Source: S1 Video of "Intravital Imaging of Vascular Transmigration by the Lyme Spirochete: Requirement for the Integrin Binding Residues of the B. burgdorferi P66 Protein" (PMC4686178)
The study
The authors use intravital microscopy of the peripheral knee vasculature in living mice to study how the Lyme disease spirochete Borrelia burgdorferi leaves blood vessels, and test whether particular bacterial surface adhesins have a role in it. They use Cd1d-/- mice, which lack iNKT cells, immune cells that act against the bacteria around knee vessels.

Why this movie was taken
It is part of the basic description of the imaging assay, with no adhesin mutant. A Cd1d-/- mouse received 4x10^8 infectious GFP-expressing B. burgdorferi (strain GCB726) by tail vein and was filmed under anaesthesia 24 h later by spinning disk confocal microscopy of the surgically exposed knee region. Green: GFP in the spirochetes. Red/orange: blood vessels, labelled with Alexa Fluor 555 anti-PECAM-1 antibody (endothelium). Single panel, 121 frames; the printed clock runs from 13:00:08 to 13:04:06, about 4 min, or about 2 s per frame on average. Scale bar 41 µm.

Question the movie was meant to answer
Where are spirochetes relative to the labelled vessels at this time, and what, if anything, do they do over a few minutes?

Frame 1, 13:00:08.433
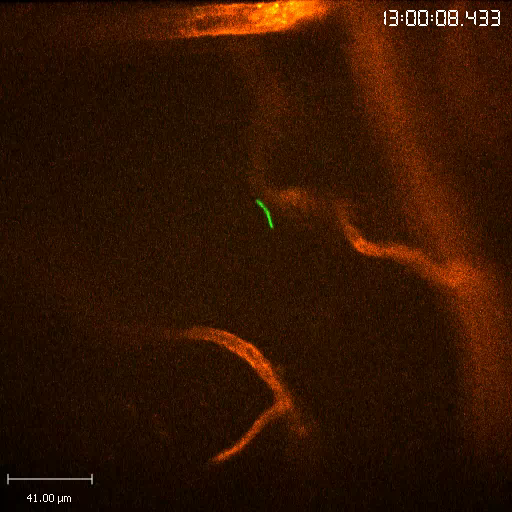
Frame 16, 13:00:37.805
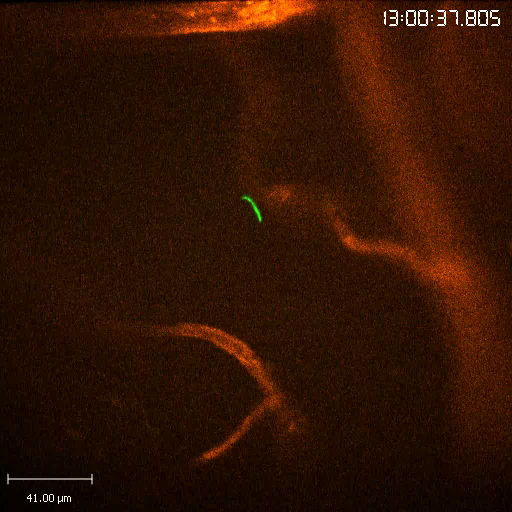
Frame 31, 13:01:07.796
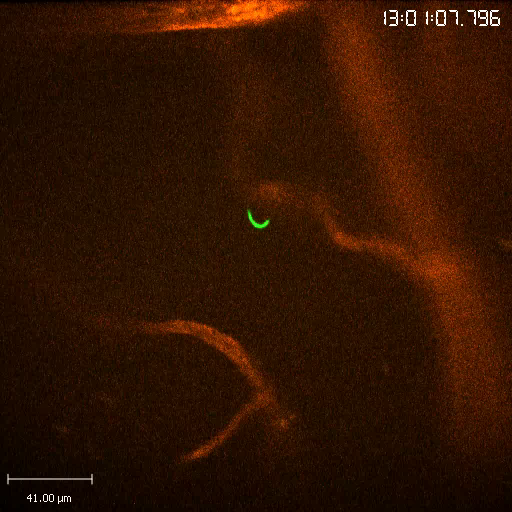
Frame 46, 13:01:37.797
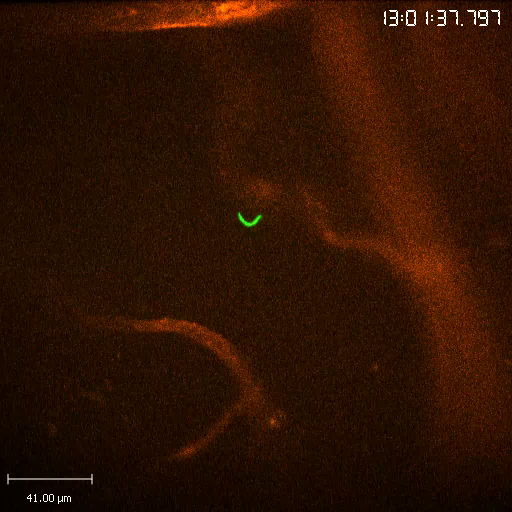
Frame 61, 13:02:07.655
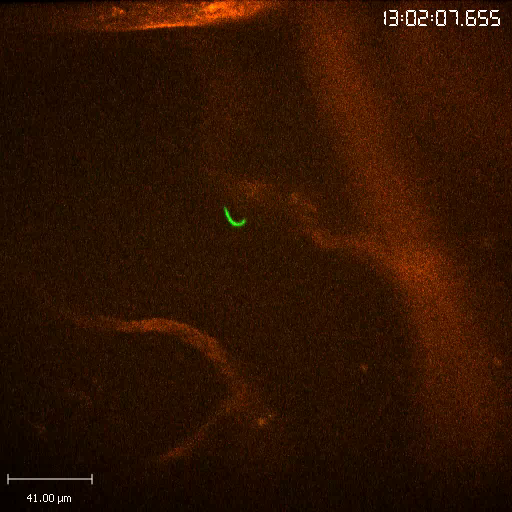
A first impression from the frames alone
The spirochete threads the same winding route for three minutes, with bends that stay fixed in the tissue while its body slides through them. The frames show the same U at frames 11, 31, 45-46 and 61-62, and the same second bend at frames 18-21, 52, 76 and 91, with either end leading. My notes put the repeats within about 1-2 µm after drift correction. Free flexing would not be expected to put bends back at the same tissue locations, so inference favours a structure that guides the whole cell: a gap between collagen fibres, a tunnel the cell opened itself, or the inside or wall of a tube with little PECAM-1 such as an initial lymphatic. If the cell made the route, early passes would create a low-resistance path that later passes reuse, a simple physical memory in the matrix. Reversal is known for this species; the fixed winding route is the less explained part.

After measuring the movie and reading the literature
Lyme bacterium reuses one winding track in tissue
One Lyme bacterium (1 of 1 in this movie) shuttles for about three minutes along the same S-shaped route in mouse knee tissue, its body sliding through bends that stay put to within about 1-2 µm, and later turns off onto a different arm.

One spirochete, the only one in this movie, moves like a train on a winding line. I traced it in all 121 frames and removed drift with four vessel regions. Traces scattered over more than 35 µm in the raw movie fall onto one S-shaped route. Up to frame 91 the bodies sweep 74-86 µm2 in three registrations and 111 in the most blurred, against at least 305 on average for shuffled shapes and about 195 for small random turns. Bends belong to places in the tissue (0.58 of curvature variance), not to places on the body (0.01). Free flexing is excluded for this cell.

What could not be tested comes first for the cause: nothing marks collagen, lymphatics or muscle fibres, there is no depth stack, and no second cell uses the track. So the guide's nature and maker are unknown.

A sliding body preserves the stretch it occupies, so the harder test is re-entry of a vacated stretch. Most re-entries are uninformative: over 55 events the cell hit the old path in 46, but straight motion would have hit 38 and constant curvature 40. Where straight motion misses, the cell still hit in 12 of 17 (11 of 14, 17 of 22 and 10 of 18 in the other registrations), against 4-6.5 for random turns. Some hits followed 60-110 s of absence. The capillary registration gives the weakest result. These are dependent events from one cell.

Several findings go against a rigid pipe. Tips at frames 31-32 miss the earlier arm by 1.0-1.7 µm in every registration. The middle limb creeps 1.4-3.4 µm, perhaps partly registration error. From frame 109, after the reader's window, the tip enters ground 2-5 µm from any earlier position, and the left limb is then re-entered 1.1-1.5 µm off. A compliant or branching space fits best, as inference.

The second movie, again one cell, shows 32 reversals over about 26 µm with 0.2 µm sideways scatter, but on a nearly straight track. Confinement is thus seen in 2 of 2 cells and fixed bends in 1 of 2.

The paper reports "to-and-fro translational motility" and offers chemotaxis; Figs 1-4 and 7 and S1 Table show no trajectories. Moriarty 2008 already described repetitive back-and-forth movement in mouse ear. What remains is the measured fixed route and its later change in one cell. Harman 2012 could not be opened, so priority is uncertain. I score it a new case of a known kind.

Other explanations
1. Free flexing or fixed body curvature: excluded for this cell; body position explains 0.01 of curvature variance, shuffled shapes sweep about 3-4 times the area. About 2%.
2. Registration or defocus artefact: four separate regions all give the collapse, so not the main effect (about 3%), but it limits precision to 1-2 µm and may cause part of the limb's creep (about 50% for creep).
3. Follow-the-leader only, with the occupied path preserved by the body: explains most of the middle limb, and simple extrapolation does nearly as well over all entries (38-40 v 46 of 55). Against: 12 of 17 turning entries hit where 5.5 are expected; some came after 60-110 s of vacancy. About 12% as the full account.
4. Cell-made tunnel with memory: first outings (frames 76-82, 109-118) are retraced, but a pre-existing gap predicts the same. About 25%.
5. Lumen or wall of an unlabelled tube such as a lymphatic: no marker; new arm and creep argue against a narrow rigid tube. About 15%.
6. Adhesion points at the bends acting as pivots: untested. About 10%.
Rivals 4-6 are versions of tissue guidance and overlap with the best explanation.

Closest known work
Nearest opened: PMC2408724 (Moriarty 2008, a check, selected passages): extravascular B. burgdorferi in mouse ear "frequently translated back and forth repetitively over a relatively lengthy distance", reversing more often at obstacles. Same: repetitive shuttling in living tissue. Left as new: the measurement, in one cell, that bends are fixed in tissue and that vacated curved ends are re-entered, and the later change of arm.
PMC7434897 (opened): Leptospira back-and-forth trial and error at a gel edge; no fixed route in the passages read.
PMC7225975 (opened): review of translocating, wriggling and lunging states from Harman 2012.
PMC5318424 (opened): review repeating this paper's back-and-forth statement.
PMC2237901 (opened): Borrelia moving to and fro across a platelet.
PMC7921401 (opened): adhesins enhancing motility in matrix.
Not readable: Harman 2012, PMC3286914, the paper most likely to describe retracing in gelatin or dermis.

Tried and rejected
Body-on-old-route coverage: uninformative, capillary registration 0.79 v 0.80, replaced by swept area. Random turns as the only baseline: too easy, since straight and constant-curvature baselines hit 38 and 40 of 55; restricted to events where straight misses. The earlier simulation P ignores dependence between frames and is dropped. Chained route position accumulates error on straight limbs (inference). First drift scripts failed in checks (the top-vessel region was never measured). Frame differences are steady at about 6.0-6.4, so no repeated or spliced frames seen.

